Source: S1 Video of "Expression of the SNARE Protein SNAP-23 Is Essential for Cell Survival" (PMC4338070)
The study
The authors made mice and cell lines in which the gene for SNAP-23, a SNARE protein used in membrane fusion and exocytosis, can be removed by Cre recombinase, and ask what its removal does to different cell types.

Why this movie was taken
It follows the shape and condition of cultured mouse embryonic fibroblasts (MEFs) after Cre is delivered. The cells are SNAP-23 fl/-: their only working SNAP-23 copy is a floxed transgene. They were infected with a retrovirus expressing Cre together with GFP, so green marks infected, Cre-expressing cells; grey is differential interference contrast, which also shows GFP-negative cells. Imaging began 4 days after infection, at 37°C, on a confocal microscope (20x objective, 1.0 µm optical slice). One field, 0.44 µm per pixel (about 450 µm across at 1024 pixels). Stated interval 20 min over 30 h, although 76 frames at 20 min make about 25 h. No printed clock or scale bar. The caption calls the line 75.1 fl/-, but a figure legend lists 75.1 as fl/+.

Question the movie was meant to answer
How do GFP-positive cells look and behave over time, compared with GFP-negative cells in the same field?

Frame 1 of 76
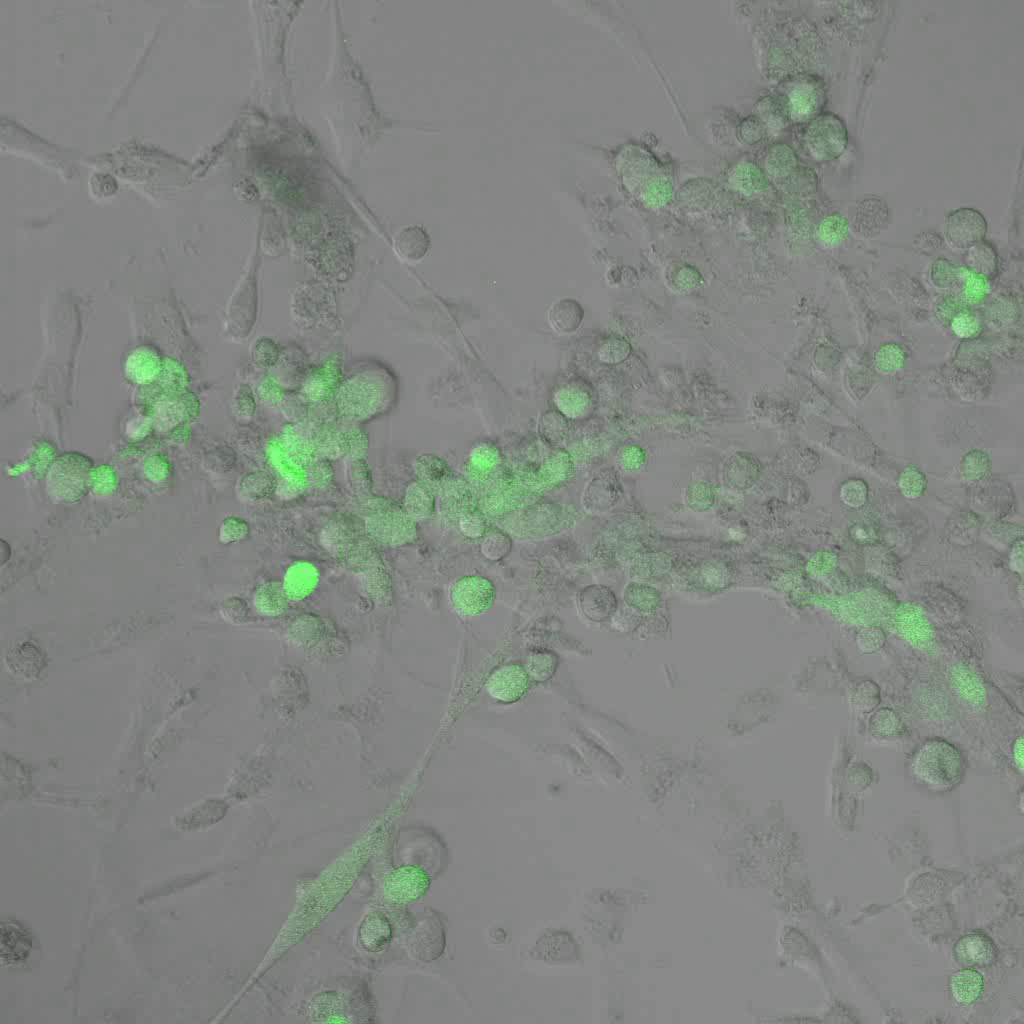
Four days after Cre delivery, this fibroblast culture is already failing, and the infected cells appear to be the worst affected. Healthy MEFs lie flat and elongated, held to the substrate by integrin adhesions and tensed by actin. They also keep renewing their surface: vesicles carry membrane and receptors outward, and SNAP-23 at the plasma membrane pairs with syntaxin and a vesicle VAMP to drive fusion. Cre removes the gene at once, but existing protein must decay or be diluted by division, so loss of function should lag by days and vary between cells.

Most GFP-positive cells here are round, many heaped in clumps with small rounded bodies, which suggests detachment or dying; mitotic rounding alone would hardly explain so many. One long GFP-positive spindle cell is still spread, perhaps because it was infected late or retains SNAP-23. Its dimmer GFP may partly reflect its thinness in the optical slice. Several GFP-negative cells remain thin and extended, but others are round or granular, so absence of GFP does not guarantee health; some may be dead cells that leaked their GFP.

The movie tests whether spread GFP-positive cells collapse while GFP-negative neighbours persist. This field alone cannot separate SNAP-23 loss from Cre or viral toxicity.

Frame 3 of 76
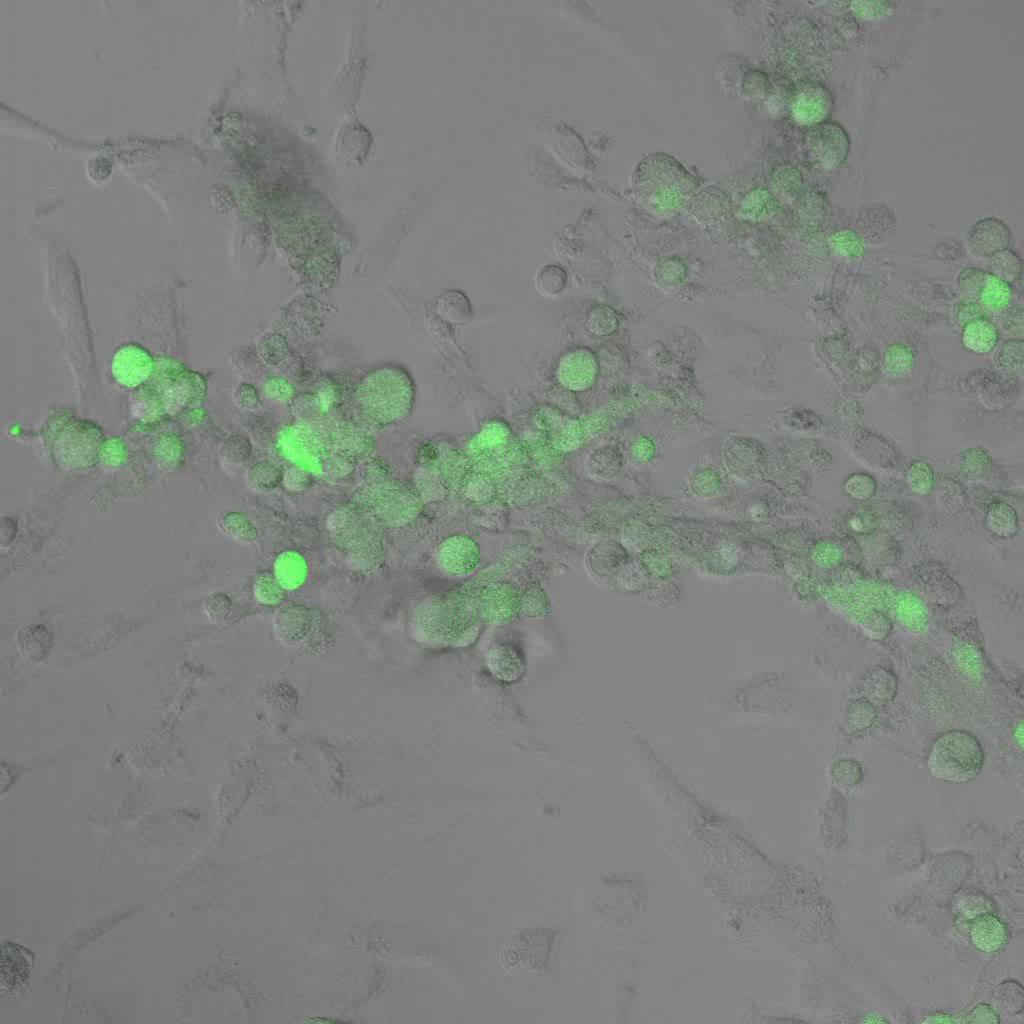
The one GFP-positive fibroblast that was still well spread has lost its hold on the substrate. Its body first shortens and thickens, joined by a thin strand to a second GFP-positive body behind it. Within the next interval the spindle is gone and a large rounded GFP-positive mass sits against the central clump. Most likely the trailing adhesions gave way and actomyosin tension snapped the cell toward its remaining anchor. The two round cells at that anchor were pulled toward the clump in the same step, which fits sudden release of stored tension. The step is too coarse to follow the cell itself, and migration out of the field remains possible.

Losing SNAP-23-dependent delivery of membrane or integrins could weaken adhesion, but dying cells also contract and detach. GFP-negative cells are changing too: one rounds up, then stretches into a teardrop, and a broad, flat cell now lies on the lower open substrate. Their shape changes look more reversible, though one long GFP-negative process also disappeared.

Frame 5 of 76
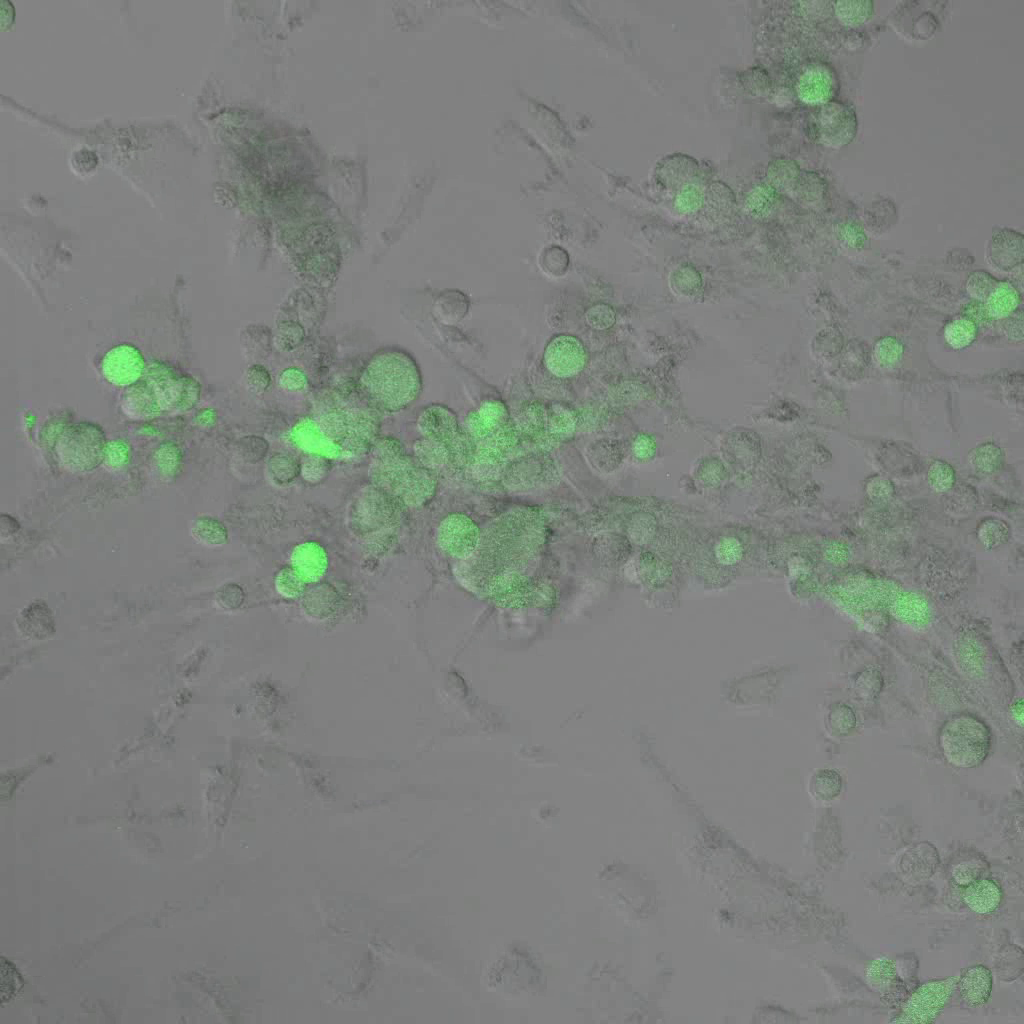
Rounded GFP-positive cells are packing together, probably because they hold one another, or the cells beneath them, more firmly than the substrate. In the lower central clump, the tailed GFP-positive mass left by the earlier collapse shortens and draws up toward the fibrous strand. By frame 5 it is a broad oval body with two rounder GFP-positive cells against it. It may be several bodies compacting; fusion cannot be judged here. Most round cells keep their GFP, so their membranes have probably not ruptured: loss of spreading seems to come before lysis.

I was wrong to call the collapsed spindle the only spread GFP-positive cell. Another, tapered and still extended, advances from the lower edge with round cells beside it, so Cre-expressing cells do not all fail together.

GFP-negative fibroblasts remain mobile. The spindle at the left is replaced by a broad, flat cell nearby, and thin spindles now occupy the area where the teardrop cell was, consistent with migration and respreading.

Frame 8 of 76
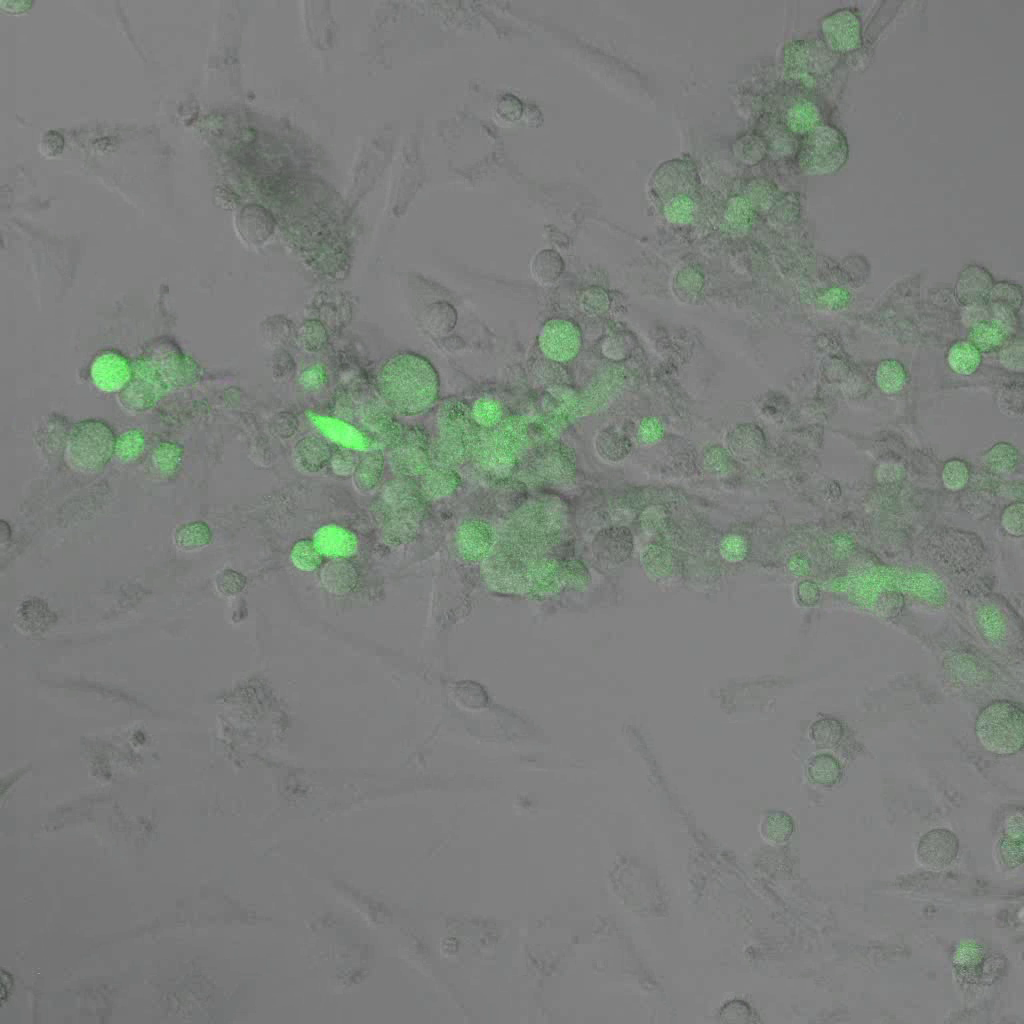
Some GFP-positive cells can still reshape themselves while most of their infected neighbours stay round. At the left edge of the central clump, the brightest one changes over the hour from a broad wedge into a narrow spindle with two pointed ends, probably through actin and microtubule remodelling, although its packed neighbours could also be squeezing or stretching it. Residual SNAP-23 could explain such a cell. The tapered cell at the lower edge is lost early, either rounding up or leaving the field. In the lower clump, the broad oval body becomes lobed, favouring several packed cells over one large cell.

Small GFP-positive fragments by the left clump disappear, perhaps through rupture or by leaving the optical slice.

GFP-negative cells also round up: one appears beside the dark granular mass, entering mitosis or detaching, and an upper spindle shrinks to compact bodies. On the open substrate below, a GFP-negative cell broadens its thin skirt, so some neighbours still spread well.

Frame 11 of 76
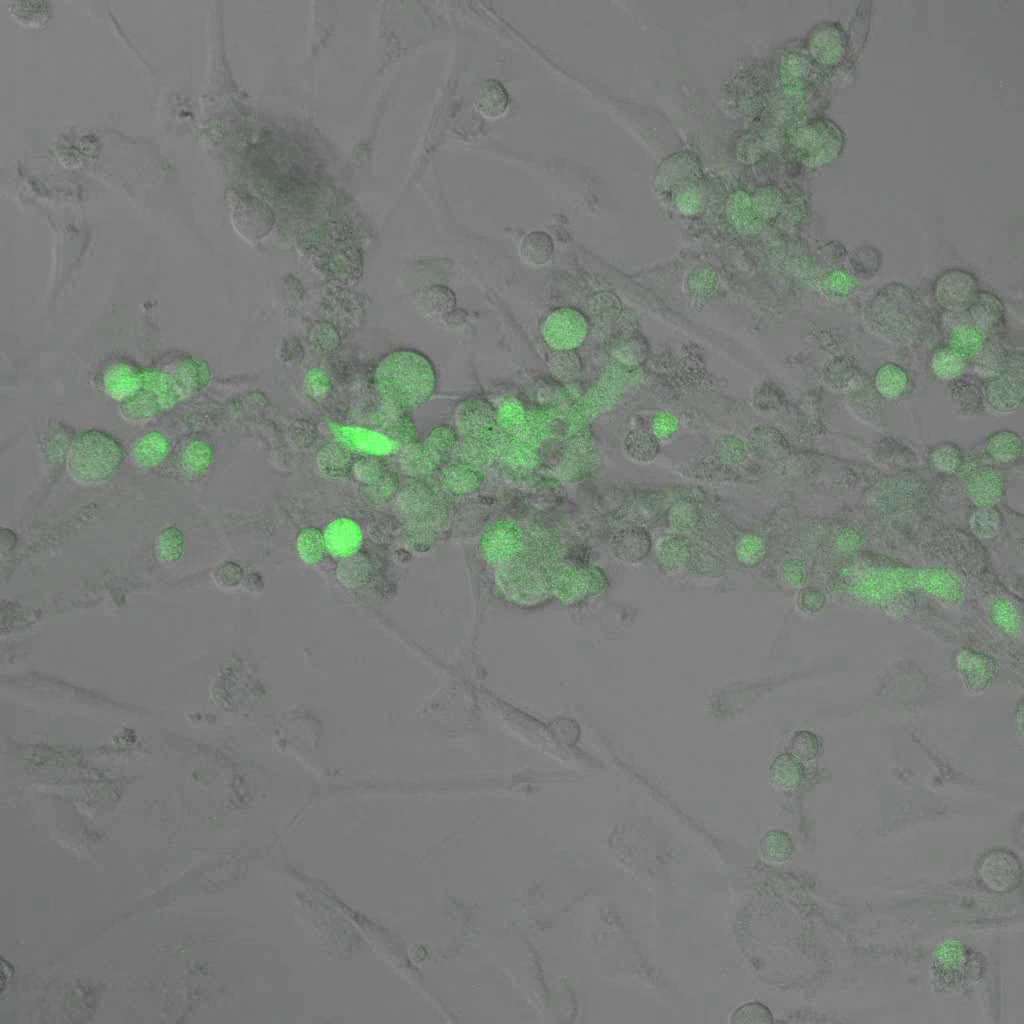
Spreading is still possible in some cells of both classes, but the GFP-positive cells mostly go the other way. The brightest member of the trio below the left of the central clump loses its angular outline and becomes a smooth sphere. Near the right edge, a pale, diffuse GFP-positive cell contracts into a compact, brighter body, probably because rounding puts more cytoplasm within the optical slice rather than because more GFP is made. Both fit cortical tension winning as adhesions weaken. The bright spindle tilts but stays elongated, so its shape is sustained.

One exception appears at the left edge: a GFP-positive cell arrives round, and a faint, broad GFP-positive patch then occupies the same place, possibly the cell reattaching and flattening.

GFP-negative fibroblasts extend long processes across the lower substrate, which requires working adhesion and cytoskeleton. Yet one round GFP-negative cell at the upper left appears to turn granular in the last interval, suggesting blebbing death outside the GFP-positive population.

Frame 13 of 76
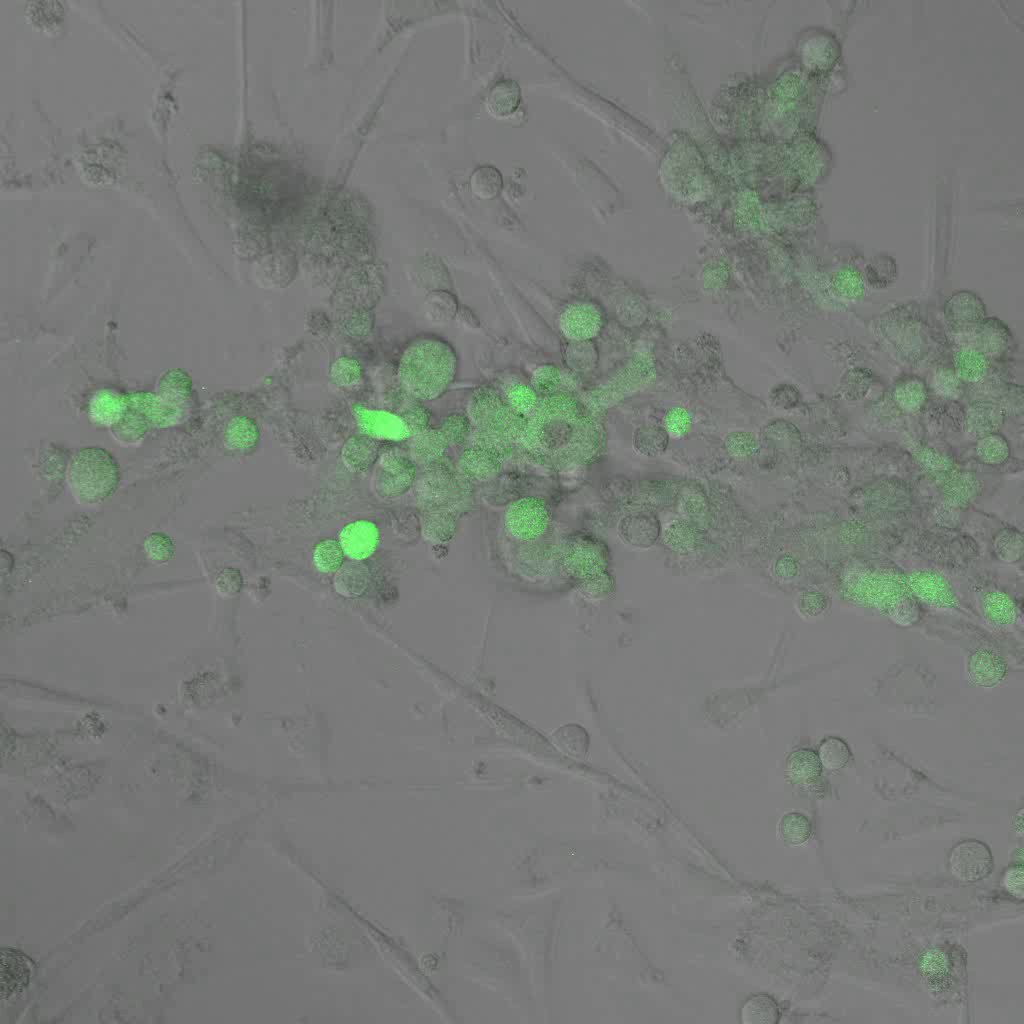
The GFP-positive cells keep losing tapered shapes, and none visibly regains one. The bright spindle, whose shape I called sustained, now shortens from about 29 to 26 µm and thickens as its points blunt, so its elongation was probably a holdout against cortical tension. A lobed GFP-positive cell near the right edge becomes a smooth sphere, while the earlier sphere below the left of the central clump stays round, arguing against brief mitotic rounding there.

One of two round GFP-positive cells at the left vanishes within one interval, leaving no obvious debris. Detachment fits better than lysis, though rupture between frames is possible. The lower central mass loses nearly half its GFP signal, while the upper right clump slips only slightly and the central clump holds its own. The mass therefore changes by itself, and its cells are probably lifting out of the thin optical slice, although leakage is possible. Within the central clump, GFP-positive material encircles a GFP-free body, perhaps a neighbour trapped or engulfed, or a vacuole.

Below, GFP-negative fibroblasts keep long, extended processes, so the substrate still supports adhesion.

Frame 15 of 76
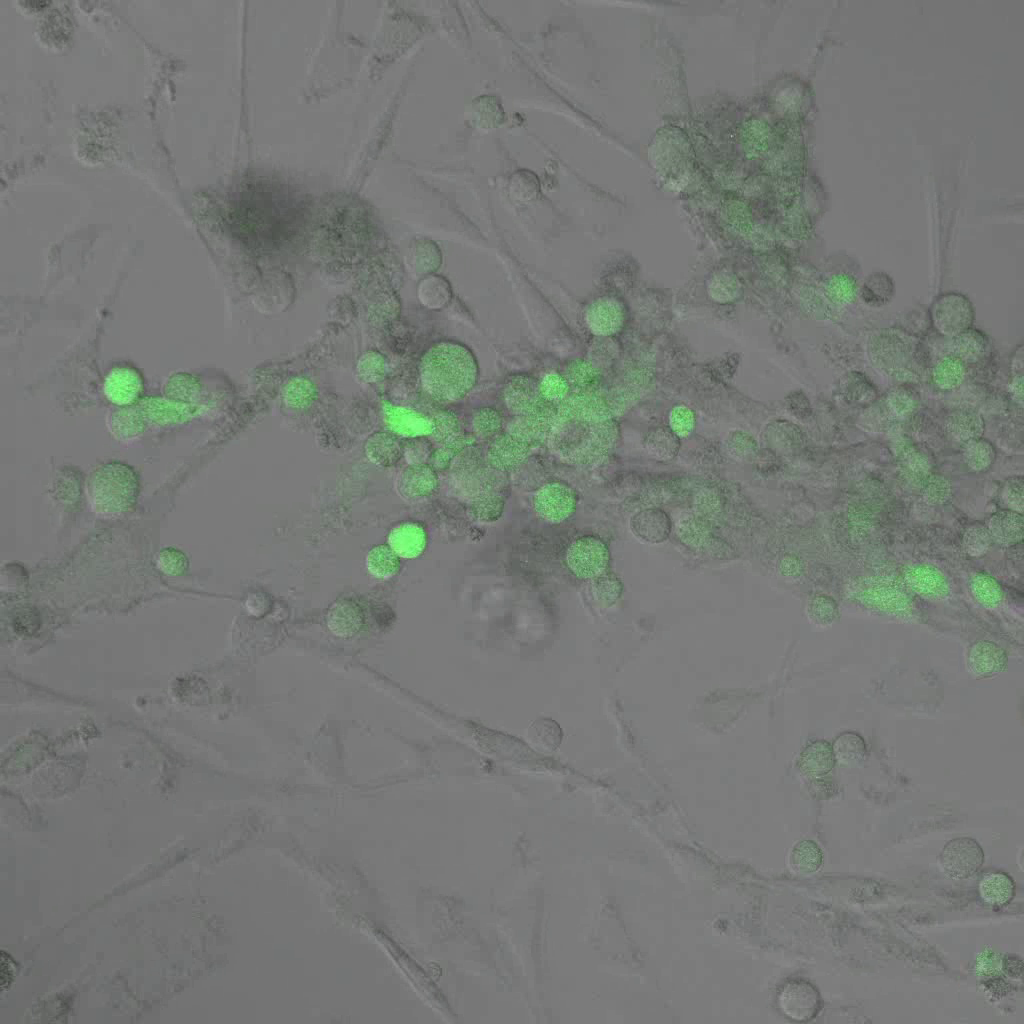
The upper part of the multicellular strand appears to be contracting, carrying its round GFP-positive passengers. The left side of the central clump moves about 10 µm right while several round infected cells near the right edge move about 10 µm left, so these parts approach by roughly 20 µm in 40 minutes. The bright elongated GFP-positive cells at the strand's lower right stay in place, so the pull is local and is not stage drift. Probably adherent fibroblasts or matrix beneath supply it, since spheres gain little traction.

The lobed lower mass comes apart: within one interval one part becomes a smooth GFP-positive sphere, and a blurred, GFP-free shape appears beside it, likely material lifted above the optical slice. This supports packed cells rather than a fused one. The trio below the clump also splits: two spheres move off together, leaving the third, so these contacts are weak.

The bright spindle draws out a point at its trailing side, and a GFP-positive cell in the left group tapers toward the clump. My reading of steady taper loss was therefore too strong, though tethered cells stretched passively would look the same. Below, GFP-negative fibroblasts stay extended.

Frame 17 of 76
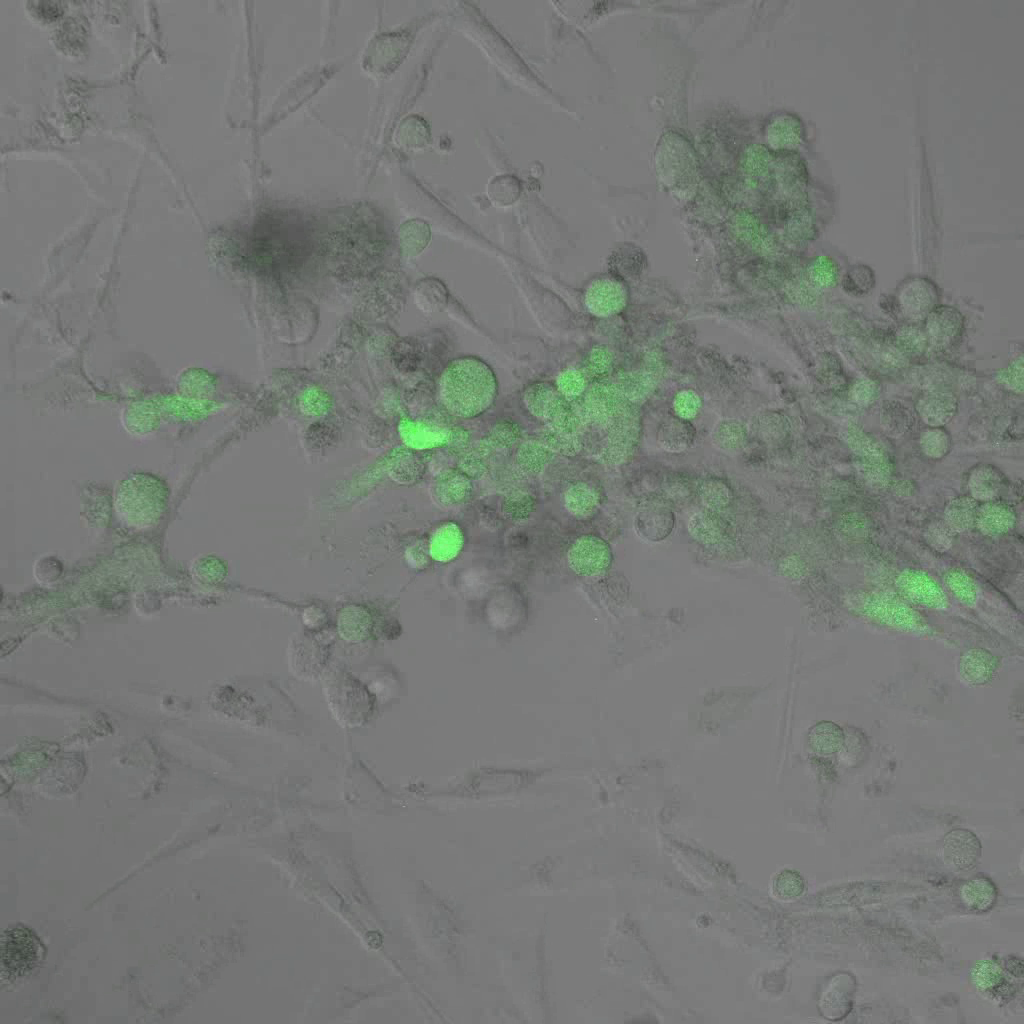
Losing hold abruptly is not confined to the infected cells. Below the central clump, the long GFP-negative fibroblast I cited as proof of good adhesion gives way: within one interval its leftward half shortens, and by frame 17 a compact, granular body sits near where its left end was, with a separate spindle further along. Adhesion failure and actomyosin recoil would explain this, as might two overlapping cells parting.

Meanwhile, some GFP-positive cells remain anchored. The faint broad one at the left now shows concave edges and drawn-out arms, the shape of an adherent cell under tension. From the left of the central clump, a diffuse GFP-positive sheet sharpens into a tapered process, probably still attached as the clump keeps moving right.

Round infected cells fare worse. The brightest in the left group vanishes without visible debris, suggesting detachment, and the smaller of the paired spheres shrinks and loses even GFP filling, consistent with death or with shifting partly out of the optical slice.

